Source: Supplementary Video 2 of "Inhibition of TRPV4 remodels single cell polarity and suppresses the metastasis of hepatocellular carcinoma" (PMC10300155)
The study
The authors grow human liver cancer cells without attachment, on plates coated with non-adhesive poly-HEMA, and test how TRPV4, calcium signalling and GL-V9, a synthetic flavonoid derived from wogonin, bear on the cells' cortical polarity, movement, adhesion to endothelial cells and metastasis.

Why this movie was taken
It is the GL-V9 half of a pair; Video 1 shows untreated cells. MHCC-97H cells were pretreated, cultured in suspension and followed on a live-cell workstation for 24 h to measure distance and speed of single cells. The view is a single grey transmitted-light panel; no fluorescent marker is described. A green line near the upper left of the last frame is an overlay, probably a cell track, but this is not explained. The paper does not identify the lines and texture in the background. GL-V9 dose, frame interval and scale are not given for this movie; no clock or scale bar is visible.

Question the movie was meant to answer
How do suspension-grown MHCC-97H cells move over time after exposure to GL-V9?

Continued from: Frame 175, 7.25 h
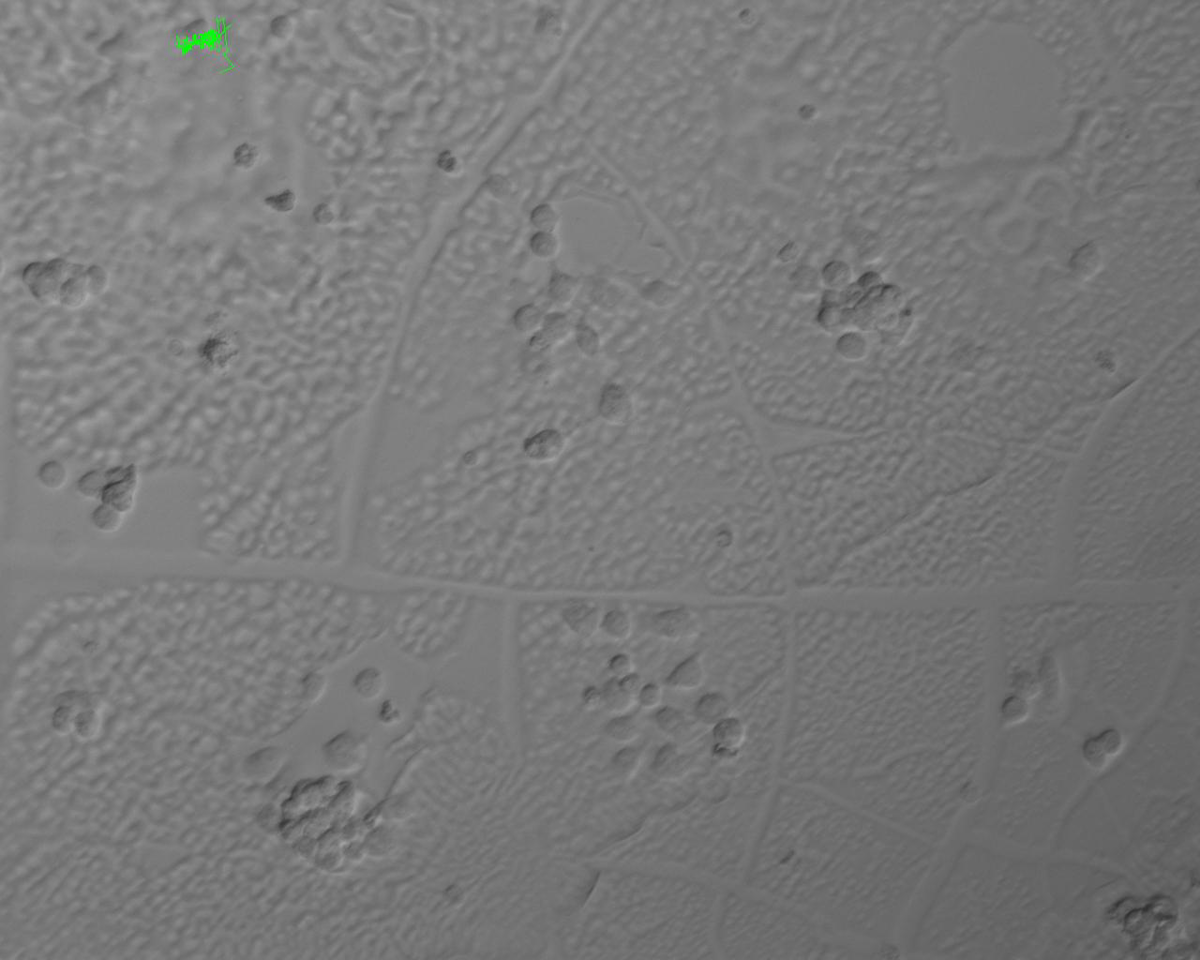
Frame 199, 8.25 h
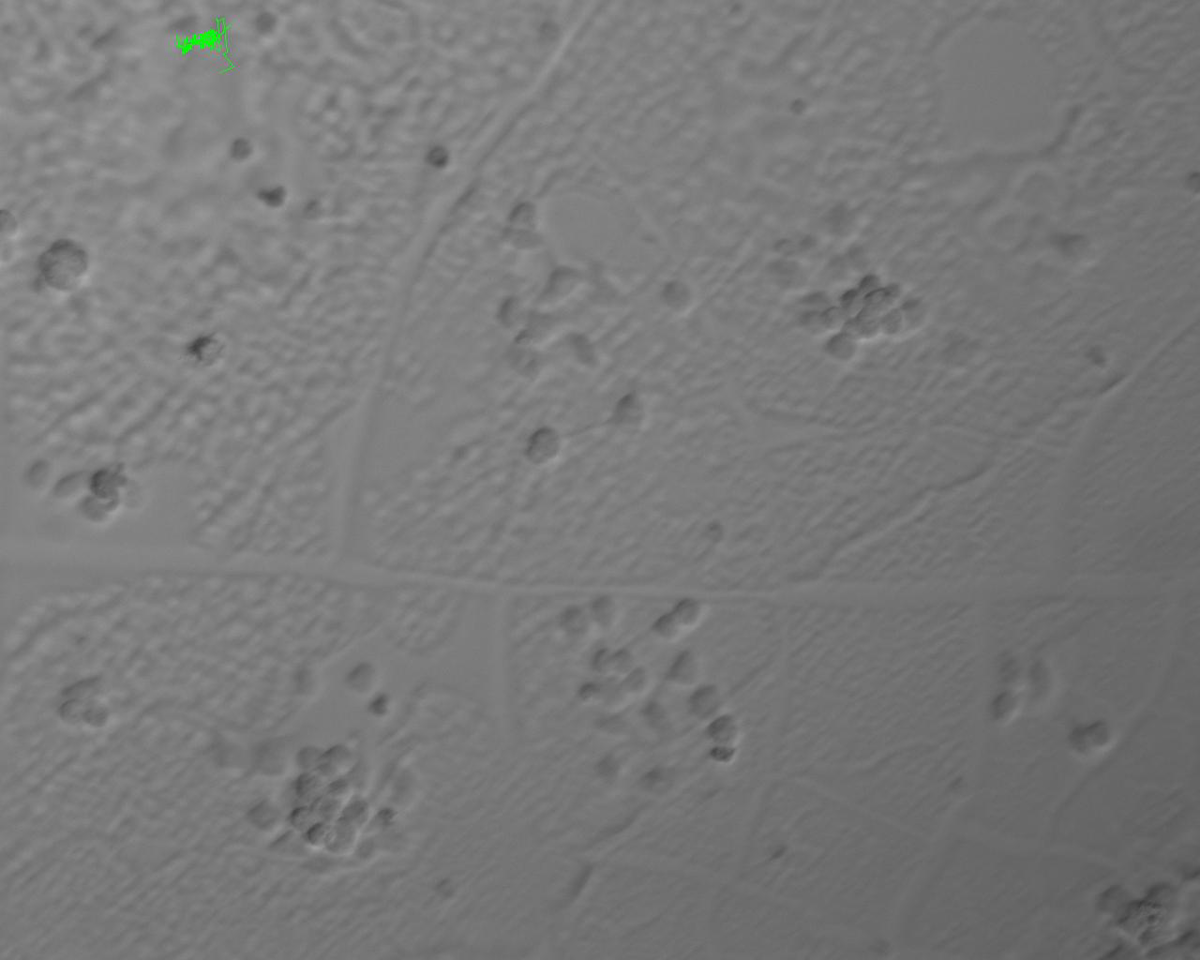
Two MHCC-97H cells divide, so GL-V9-treated cells still proliferate under weak anchorage. The cell that had crawled out of the lower-left cluster becomes a smooth sphere by about 7.45 h and splits into two touching bodies at 7.88 h. At the top of the lower central group, a flat, granular cell rounds by 7.67 h and cleaves into an equal pair by 8.00 h. Flat cell, sphere, furrow and pair follow in that order within about half an hour, as expected for mitotic rounding and cytokinesis, although no chromosomes are visible.

The leftmost aggregate goes from a row of rounded cells to a stubby mass by about 7.75 h, then to a near-round ball, its small end cell slipping underneath. Cortical tension and cadherin adhesion could pull it together, but this aggregate tumbles, so it may be turning end-on; the opening I described earlier may likewise have been partly rotation.

The lower-left cluster becomes more grape-like as rounded cells stand out, although a focus shift contributes. The knobbly cell and the left trio's wrinkled body stay dark and irregular, consistent with dying cells. The track stops growing, which could mean tracking ended rather than the cell stopped.

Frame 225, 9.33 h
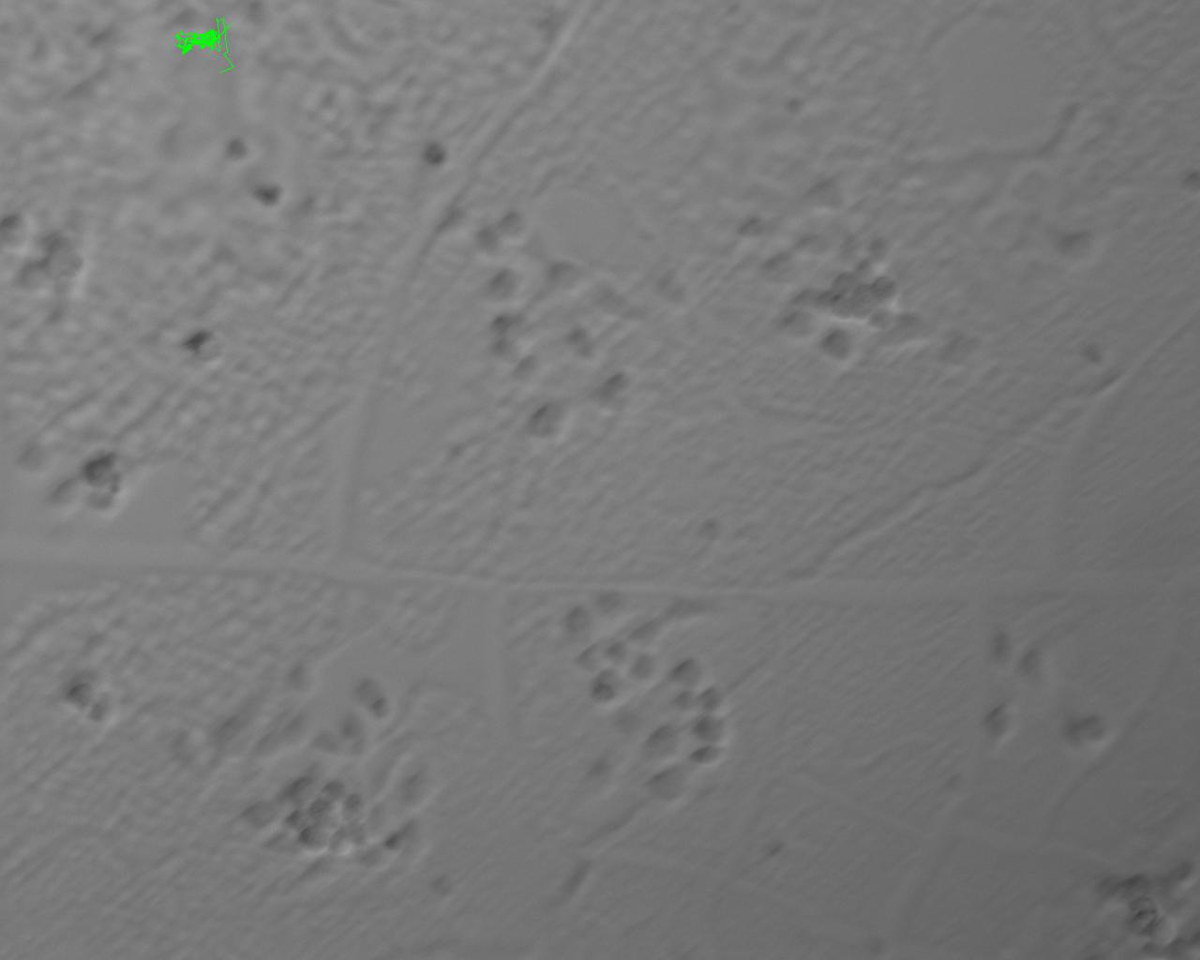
MHCC-97H cells keep dividing, and some daughters regrip the substrate. In the lower central group, a smooth sphere elongates at 9.12 h and is two small neighbours by 9.17 h. The pair formed there an hour earlier flattens and stretches into a slender streak between about 8.4 and 9 h, as daughters do when they respread after cytokinesis. Longer outlines also reappear beside the lower-left cluster. Two singles below the upper central group, joined by the thin strand until softer focus hides it, turn angular after 8.6 h and draw somewhat closer. Actin-driven spreading through gaps in the poly-HEMA would explain these shapes; softer focus could exaggerate them.

Cell–cell contacts also loosen. The leftmost ball opens into an irregular group, mostly after 8.6 h, so its rounding was brief, whether packing or turning end-on. The upper right cluster loses its berry-like outline as peripheral cells stand apart, and the right-hand trio separates slightly. Weak junctions yielding to substrate traction or drift could explain this, and division adds cells that need room. The track fills in only within its old area, so tracking has not ended but motion stays local.

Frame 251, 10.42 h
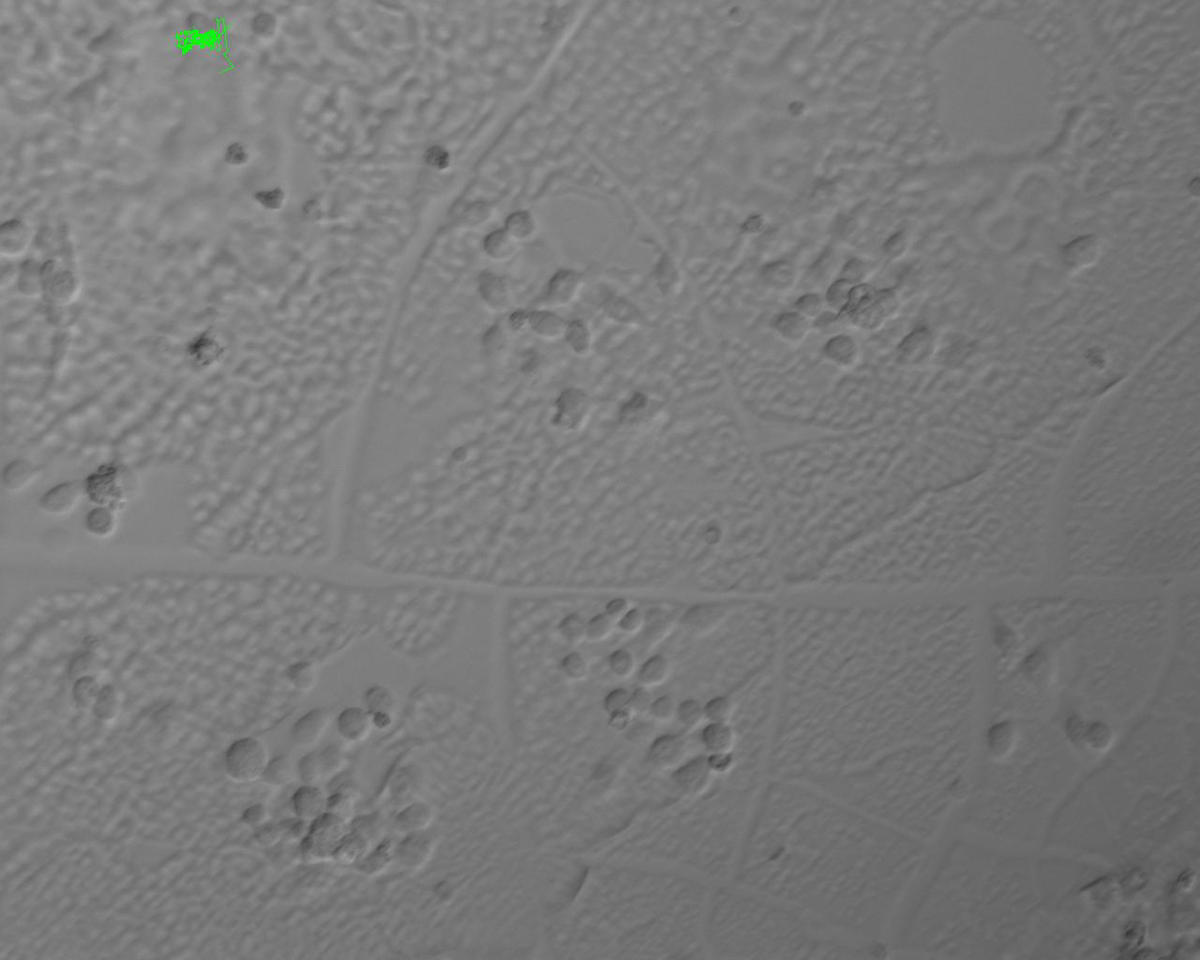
MHCC-97H cells are rounding up from a brief grip, and one divides. In the lower central group, a smooth sphere narrows across its middle at 9.83 h and is two small neighbours by 10.0 h, best explained by cytokinesis. Angular, elongated outlines at the edge of the lower-left cluster, still visible once focus sharpens around 9.7 h, give way to smoother, rounder cells. One flat, angular cell there becomes an unusually large sphere within about ten minutes, by 10.17 h. Such fast rounding fits mitotic entry, though failing adhesions yielding to cortical tension could also produce it; no daughters are visible.

The two singles below the upper central group remain linked by a thin strand until about 10.0 h. By 10.25 h the link is gone and the right cell has rounded, supporting a membrane tether over a coating crease. Both then look lumpy, which could mean blebbing or early damage.

Beside the leftmost aggregate, a thin outline several cell diameters long becomes visible as focus sharpens, suggesting that cells there have stretched along the substrate. Beside the wrinkled body of the left trio, a spindle-like cell shortens to an oval. The track adds no motility evidence.

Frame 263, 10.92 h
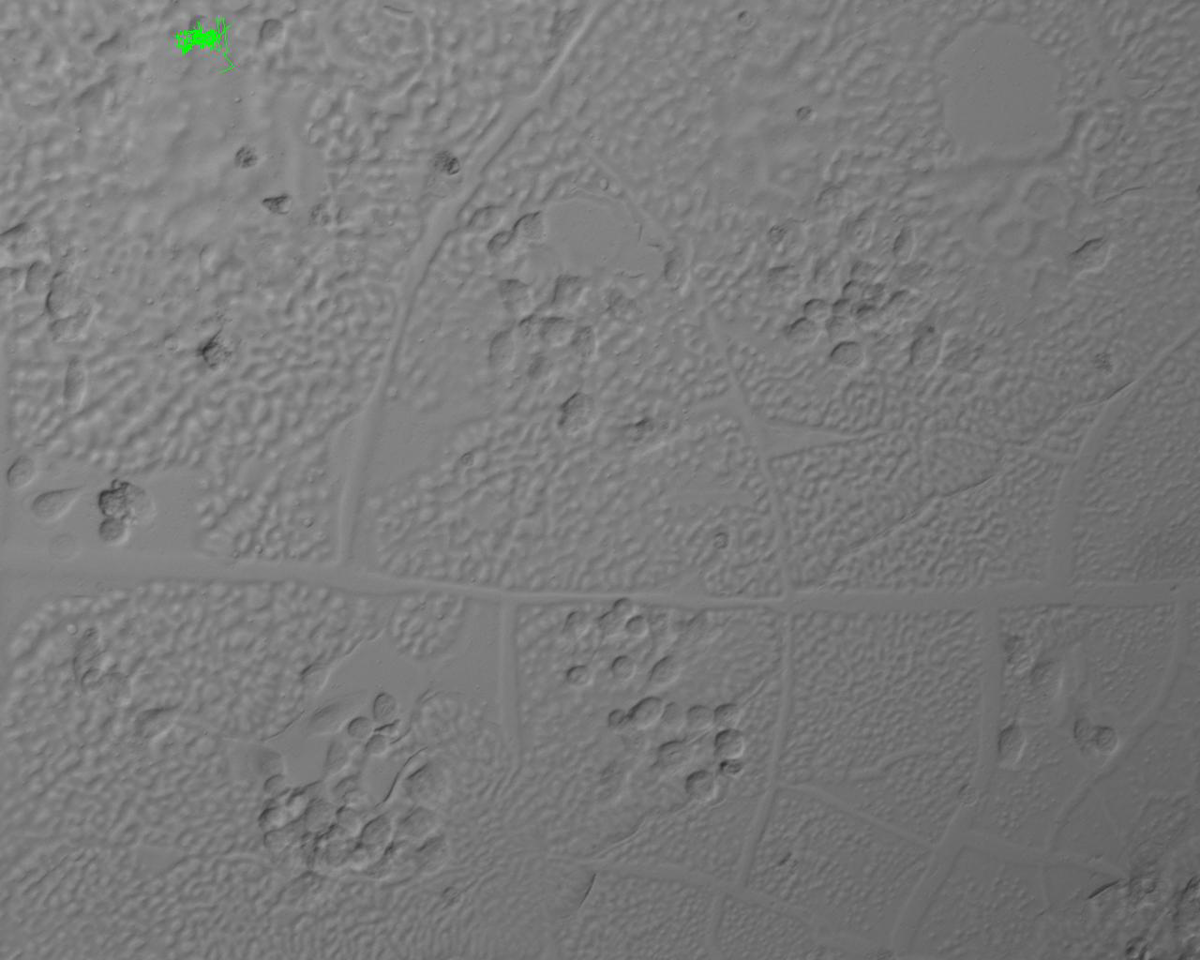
Two rounded MHCC-97H cells at the lower-left cluster leave the spherical state, one by ordinary division and one by breaking into lobes. A sphere on the smooth patch is replaced by two equal, touching bodies between 10.67 and 10.71 h, and they separate slightly, as daughters would. The large edge sphere moves roughly one diameter inward, then between about 10.8 and 10.9 h becomes several lobes at once. Multipolar division of a large, perhaps polyploid, cell fits that size and speed; blebbing at the start of death is equally possible. The shared timing of rounding and break-up nevertheless favours mitotic entry over passive rounding.

The sharp-cornered smooth patch, present from the start, is exposed again as cells move off it, so it is probably a bare gap in the coating. A thin, flat cell remains spread at its far end.

In the left trio, the oval cell becomes a teardrop, its narrow end toward the wrinkled body. That could be a polarised cortex or a small adhesion holding one end. Beside that body, a pale, rounded outline becomes clearer after 10.67 h: membrane ballooning in a dying cell, or an intact cell partly hidden before. Upper central cells look more angular, but focus has shifted toward the coating.

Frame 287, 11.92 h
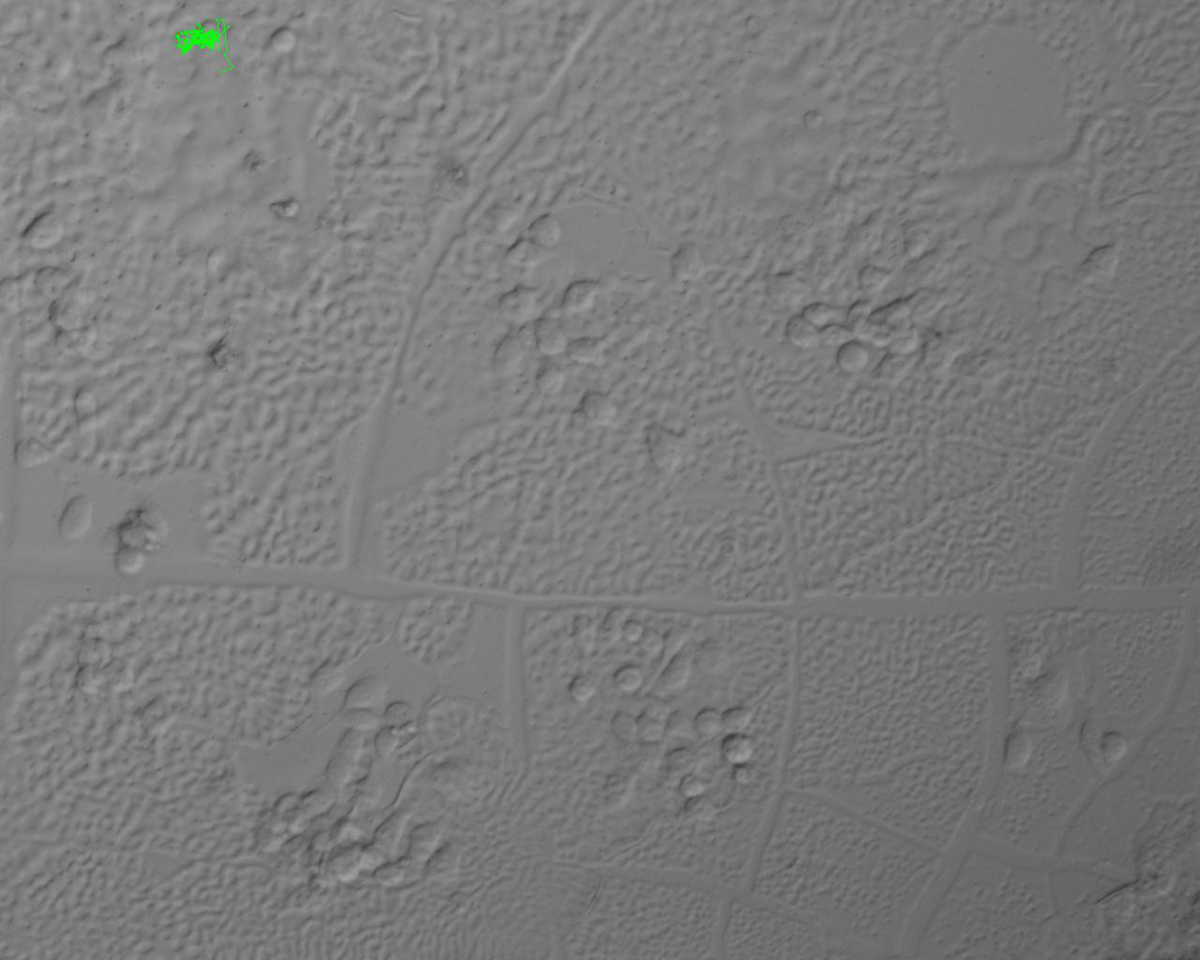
Weakly held MHCC-97H cells keep rounding up, and one probably divides. At the lower edge of the lower central group, one rounded cell is replaced by two smaller spheres by about 11.67 h, which fits cytokinesis, although a hidden second cell is possible. Beneath the upper right cluster, a broad, flat-edged cell becomes a smooth sphere by 11.92 h, from mitotic entry or failing adhesion.

In the left trio, the teardrop cell draws in its narrow end and becomes a smooth oval. Such quick reversal suggests a brief attachment or transient cortical asymmetry rather than stable front–rear polarity, although turning could change its outline too. The wrinkled body beside it stays irregular, consistent with a dying cell.

In the lower-left cluster, cells line up along the smooth patch, forming a chain by about 11.4 h, while a flat-looking cell at the patch's upper edge becomes rounder by 11.92 h. The patch keeps its sharp edges as these cells rearrange, as a bare gap would. The small granular body at the chain's end is probably the cell that turned ragged above this cluster hours earlier, still not cleared by its neighbours.

The upper right cluster looks more tightly bunched, but a focus change weakens that reading. The unchanged track gives no motility evidence.

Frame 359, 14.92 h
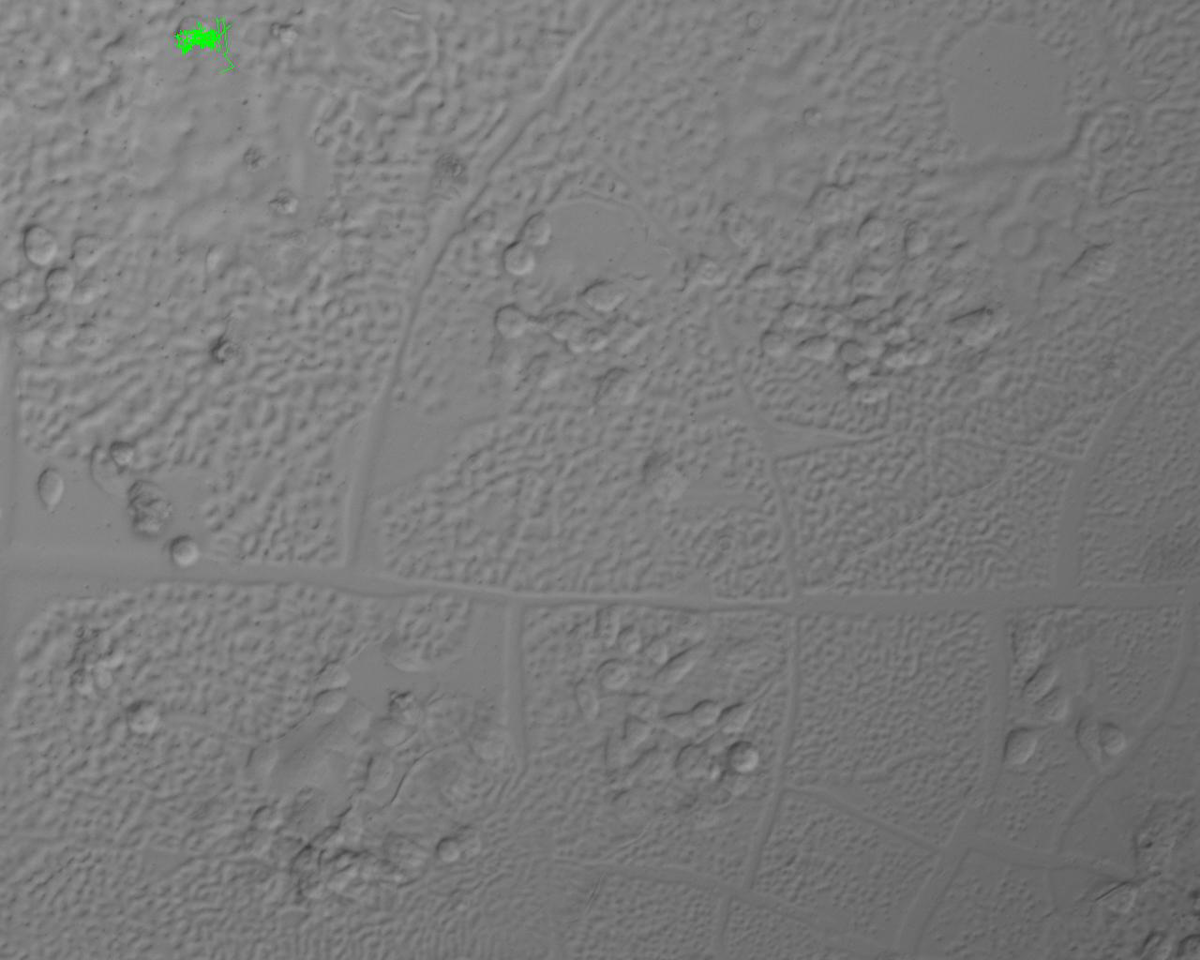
MHCC-97H cells divide repeatedly across several groups, so treated cells proliferate while loosely anchored. In and around the upper right cluster, spheres cleave into equal pairs at about 12.3, 12.9 and 13.0 h. In the right-hand group, a flat, angular cell rounds by 13.29 h, furrows by 13.54 h and leaves two neighbours that flatten into ovals. Beside the lower-left cluster, another flat cell becomes a sphere by 14.17 h and a pair by 14.58 h. This repeated order, flat cell, sphere, furrow, pair, is what mitotic rounding and cytokinesis produce, even without visible chromosomes.

On the lower-left smooth patch, the chain disperses and pale, low-relief cells spread from about 12.5 h, leaving a broad, streaky sheet by 14.92 h. They probably adhere where the coating is missing.

The upper right cluster fans out, mostly by 12.9 h; new daughters as well as weak contacts must contribute. The leftmost aggregate opens into separate round cells. In the left trio, the lower sphere detaches by 13.42 h, while the wrinkled body becomes rounder and granular, perhaps swelling as it dies. The unchanged track adds no motility evidence.

